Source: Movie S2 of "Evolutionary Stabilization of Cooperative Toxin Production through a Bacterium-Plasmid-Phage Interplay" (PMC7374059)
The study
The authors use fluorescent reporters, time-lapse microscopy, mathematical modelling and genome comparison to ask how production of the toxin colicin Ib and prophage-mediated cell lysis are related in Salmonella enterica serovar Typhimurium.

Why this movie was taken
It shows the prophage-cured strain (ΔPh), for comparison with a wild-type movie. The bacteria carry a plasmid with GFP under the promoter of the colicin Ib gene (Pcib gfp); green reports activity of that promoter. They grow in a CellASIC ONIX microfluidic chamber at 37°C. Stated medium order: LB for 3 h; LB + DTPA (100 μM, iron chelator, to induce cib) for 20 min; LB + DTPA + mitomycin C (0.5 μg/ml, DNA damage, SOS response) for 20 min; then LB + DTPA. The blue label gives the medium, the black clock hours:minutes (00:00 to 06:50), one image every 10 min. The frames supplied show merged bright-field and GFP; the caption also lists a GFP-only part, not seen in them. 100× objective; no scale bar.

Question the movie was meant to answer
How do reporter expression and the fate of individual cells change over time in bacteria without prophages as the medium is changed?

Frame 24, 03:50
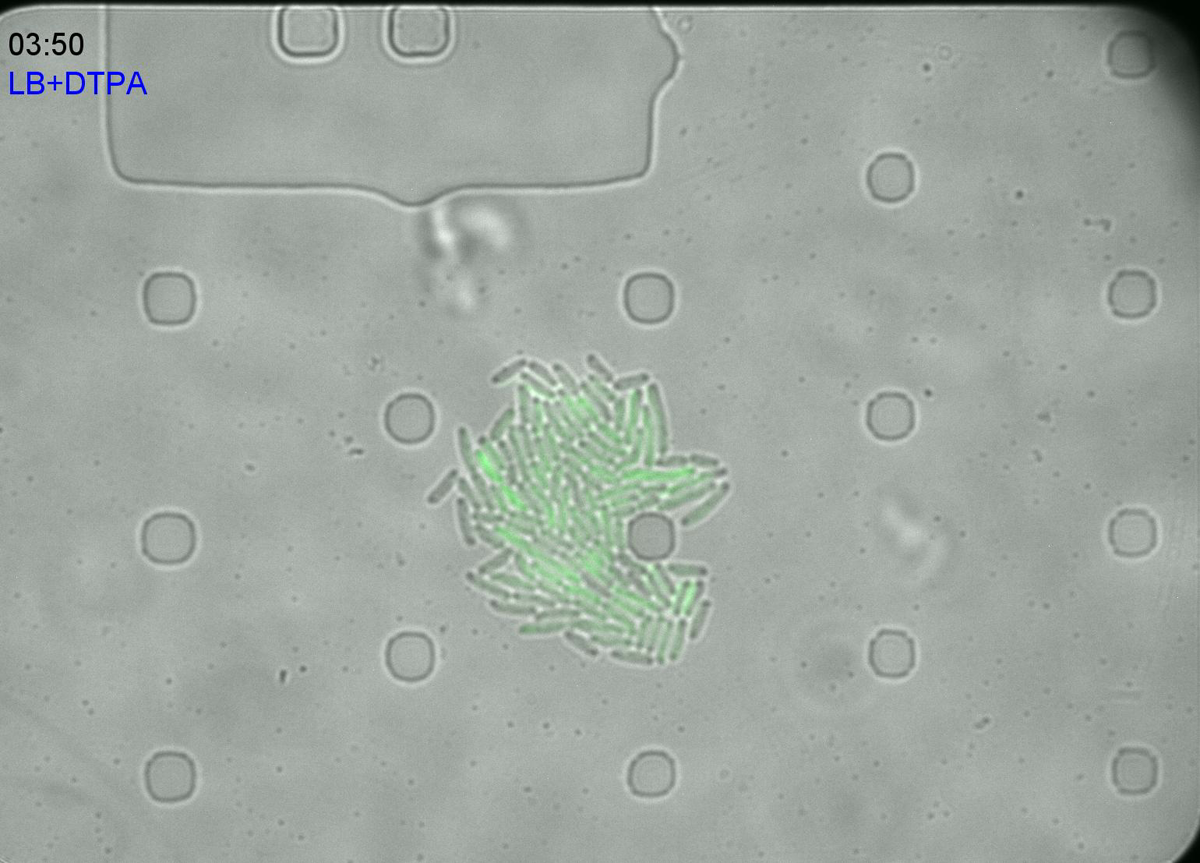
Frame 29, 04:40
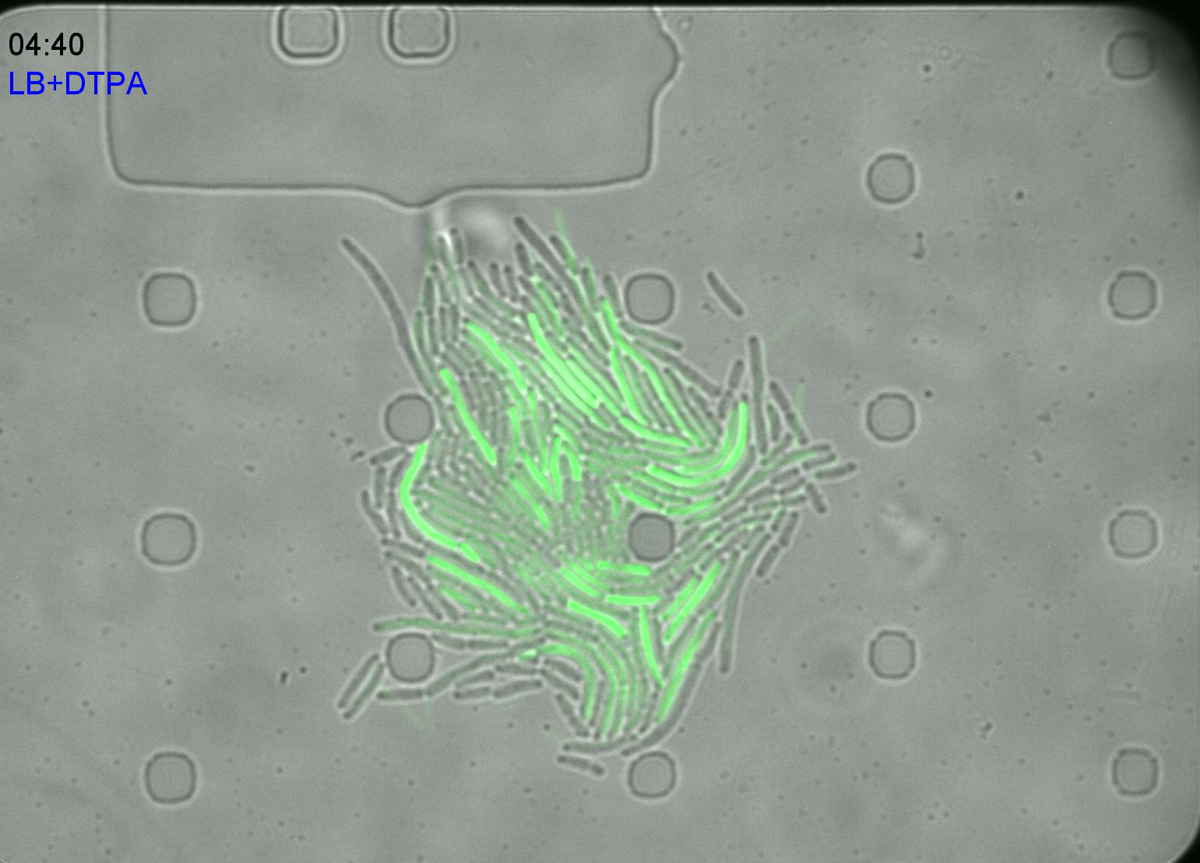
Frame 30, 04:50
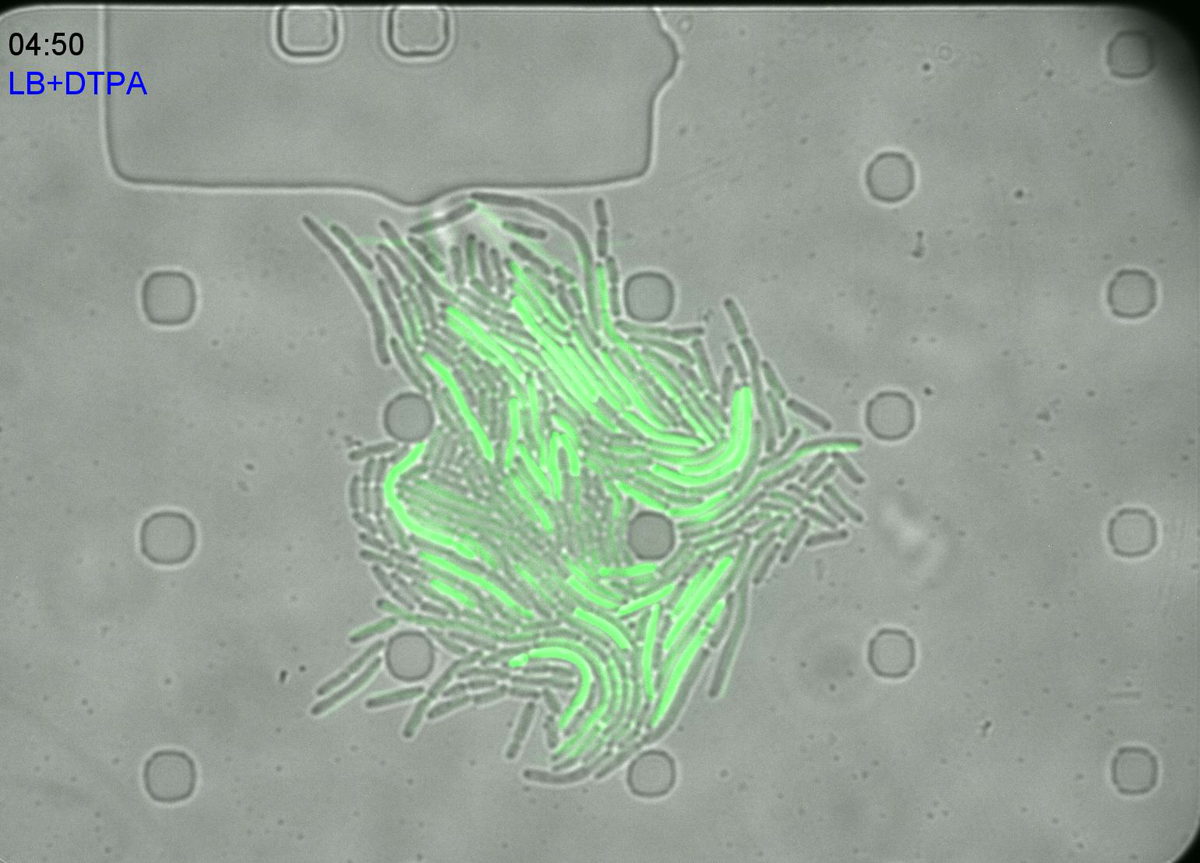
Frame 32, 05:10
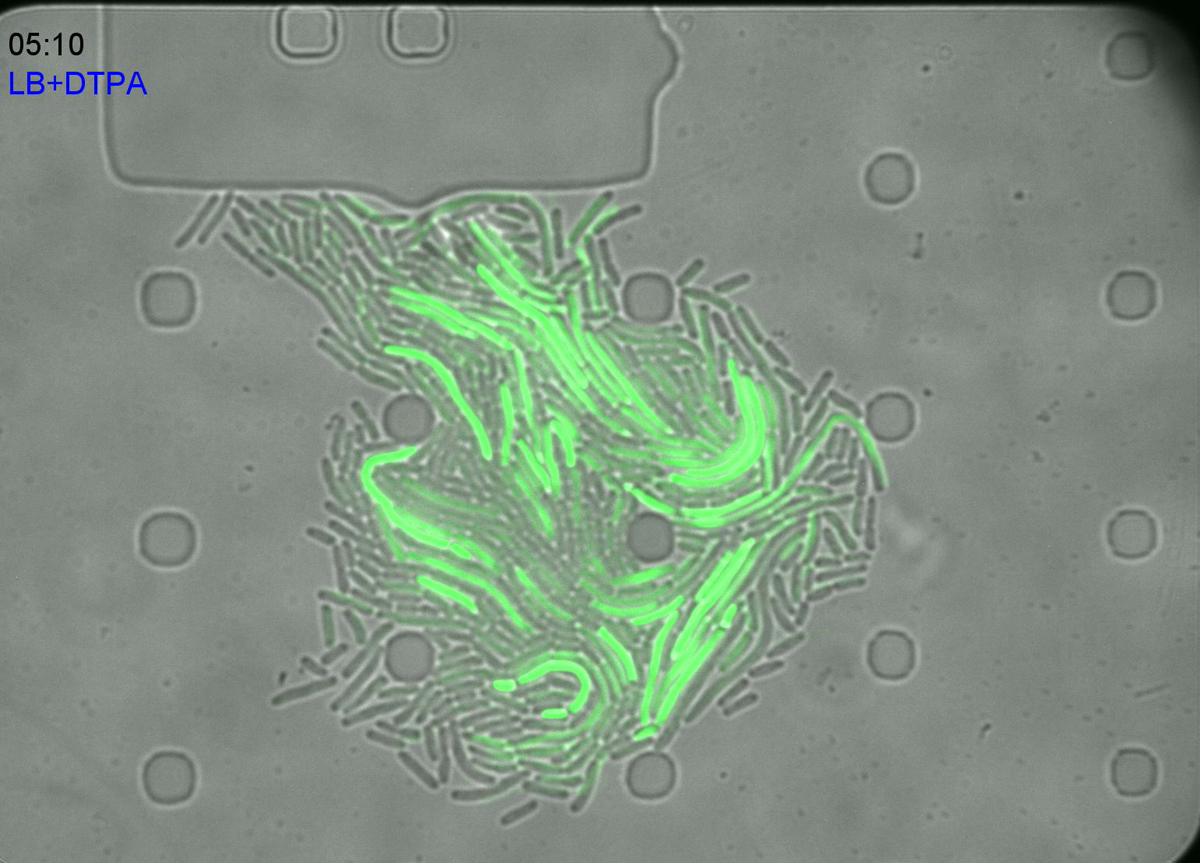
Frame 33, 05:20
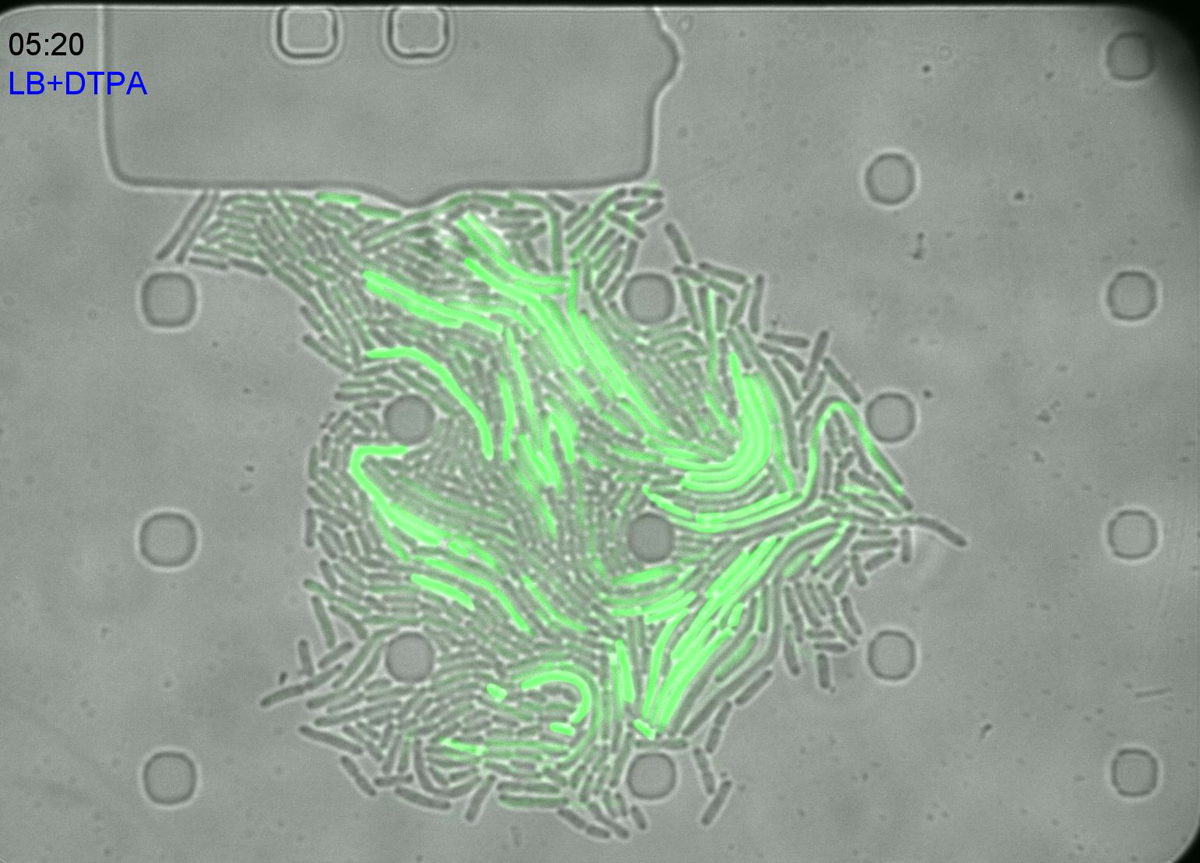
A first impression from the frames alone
The split may arise in how cells leave the stress response, not in whether they enter it. Frames: most cells, not just the later filaments, gain GFP from 03:40 and many become longer by 04:10-04:20, including dim rim cells. Most then return to short rods and lose GFP, while a minority keeps brightening and elongating. Knowledge: mitomycin C activates SOS, and SulA delays division. Inference: nearly all siblings may respond, and late bimodality may come from failed or delayed repair in a minority. In that case, high toxin expression would mark cells that did not recover, rather than a separate producer subpopulation chosen at the start.

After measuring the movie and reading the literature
Most cells respond; only some stay bright filaments
After a short pulse of DNA damage most of the inner colony switches on a toxin reporter, and later a minority are bright filaments among dimmer rods; in a dozen hand-followed cells early brightness was a loose guide to fate, not a fixed one.

What cannot be tested comes first: no movie omits mitomycin C, nothing reports DNA damage, and I could not build full lineages. The argument rests on population pixels and twelve hand-chosen tracks in one colony.

After chelator and a brief mitomycin C pulse the inner colony responds broadly. About 54% of cell area is above the reporter threshold at 03:40 and 80% at 03:50-04:00. The distribution is one broad slope until about 04:20; a bright shoulder forms around 04:40-05:00. The display saturates there, so I do not lean on its shape.

The first reader's wording goes too far at the rim. The outer band stays near the display floor while the interior rises strongly. Rim cells look longer, but my automatic length measure failed on long cells and does not confirm it. One clear case is a mid-brightness edge cell that reached about 125 pixels, roughly four normal rods, and then divided.

Were later bright cells marked early? Often. Of ten traced back from 04:30, seven were at or above the 78th percentile at 03:50, and the region of the brightest was green before the drug. But one of ten, at the left rim, was dark until 04:10 and then became one of the brightest. Two early-bright groups became dim rods by 04:40-05:00, and one bright filament broke into paler rods by 05:00-05:10. Across the twelve tracks early and later ranks did not correlate (rho 0.07, p 0.82), although picking bright cells makes that test weak. So the refuting condition, a distinct early high and long class, was not found; equally, early level is not shown to be irrelevant.

The broad rise followed by divergence also appears in the wild-type and lysis-reporter movies, untracked there. It does not require loss of prophages.

My reading, at about even odds, is that much of the late contrast reflects how long cells remain undivided: dividers dilute GFP, the rest accumulate it. SulA, failed repair and dilution itself are inferences. Pre-set differences and colony position clearly contribute.

The paper reports unimodal cib expression and uses this movie to show absence of lysis; its bulk growth data agree that the prophage-free strain survives. The nearest work, in E. coli, already links colicin expression to elongation, delayed division and reversible switching, and the same reporter was never bimodal across doses. What is left is a modest new case: divergence after a pulse, with a few crossing fates. Raw GFP images, complete lineages and an SOS-only reporter would settle it.

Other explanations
1. Cells set high before mitomycin C (spontaneous SOS, Fur state, plasmid copy number) become most filaments: about 30%. For: Q is the top track at frame 23 and its region is green at frames 20-21; 7 of 10 at or above p78. Against: F1, F2, J were not high; D and W were high and did not persist.
2. Position in the colony (crowding, drug/chelator access, rim dilution, glare from neighbours) is the main cause: about 15%. For: steep GFP gradient with depth. Against: adjacent K and R1 differ; F1 arose at the rim. It certainly contributes to early GFP.
3. Display/imaging artefact as main cause: about 5%. GFP floor clipped, green saturated, blocky chroma, some cells move between exposures. These spoil histogram shape and the 'off' state, but not a cell seen to brighten or divide.

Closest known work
Nearest: PMC5292716 (opened). E. coli colicin A/E2/E7 time-lapse: expressers are longer, divide later and switch back to non-expressers; with mitomycin C all cells brighten and are sorted into lower and higher expressers. Same: bright-long-slow link, reversibility, all brighten. Differs: E. coli, group A colicins, no pulse, no traced early-level test in the passages read. Left as new here: only the sequence after a brief pulse for colicin Ib in Salmonella, with a few crossing fates.
PMC4675545 (opened): same Pcib gfp reporter; most cells positive with MitC+DTPA, never bimodal. No pulse or lineages in passages read.
PMC4353708 (opened): colicin E2; nearly all cells respond, timing varies at low dose. Constant drug, lysis endpoint.
PMC8072944 (opened): SOS ON/OFF subpopulations and filamentation in S. Typhimurium by flow cytometry.
PMC2994835 (opened): heterogeneous LexA-gene expression; filaments without lexA-gfp, resembling dim long cells.

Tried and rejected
Optical-flow lineages: bright-field fitted, but fine-scale GFP agreement was 0.22-0.66 per step; not used. Automatic segmentation merges packed cells, so only used as a pixel mask; its per-cell counts are unusable. Rim-length segmenter visibly rejects long cells after the drug: medians stay at 28-41 px, so it does not confirm elongation; only its pre-drug lengths are used, and elongation rests on eye and the R1 track. Lineage A (left bright pair) became ambiguous at frames 26-27 and was dropped. Straight-line sampling underestimates curved cells (F1, K, Q at frame 28). The D track samples the lower cell of the pair at frames 23-24 and the upper from 25; both were bright, and it is treated as one group. An earlier draft said W had faded by frame 28; it had not (p87), and dims at 29-31.

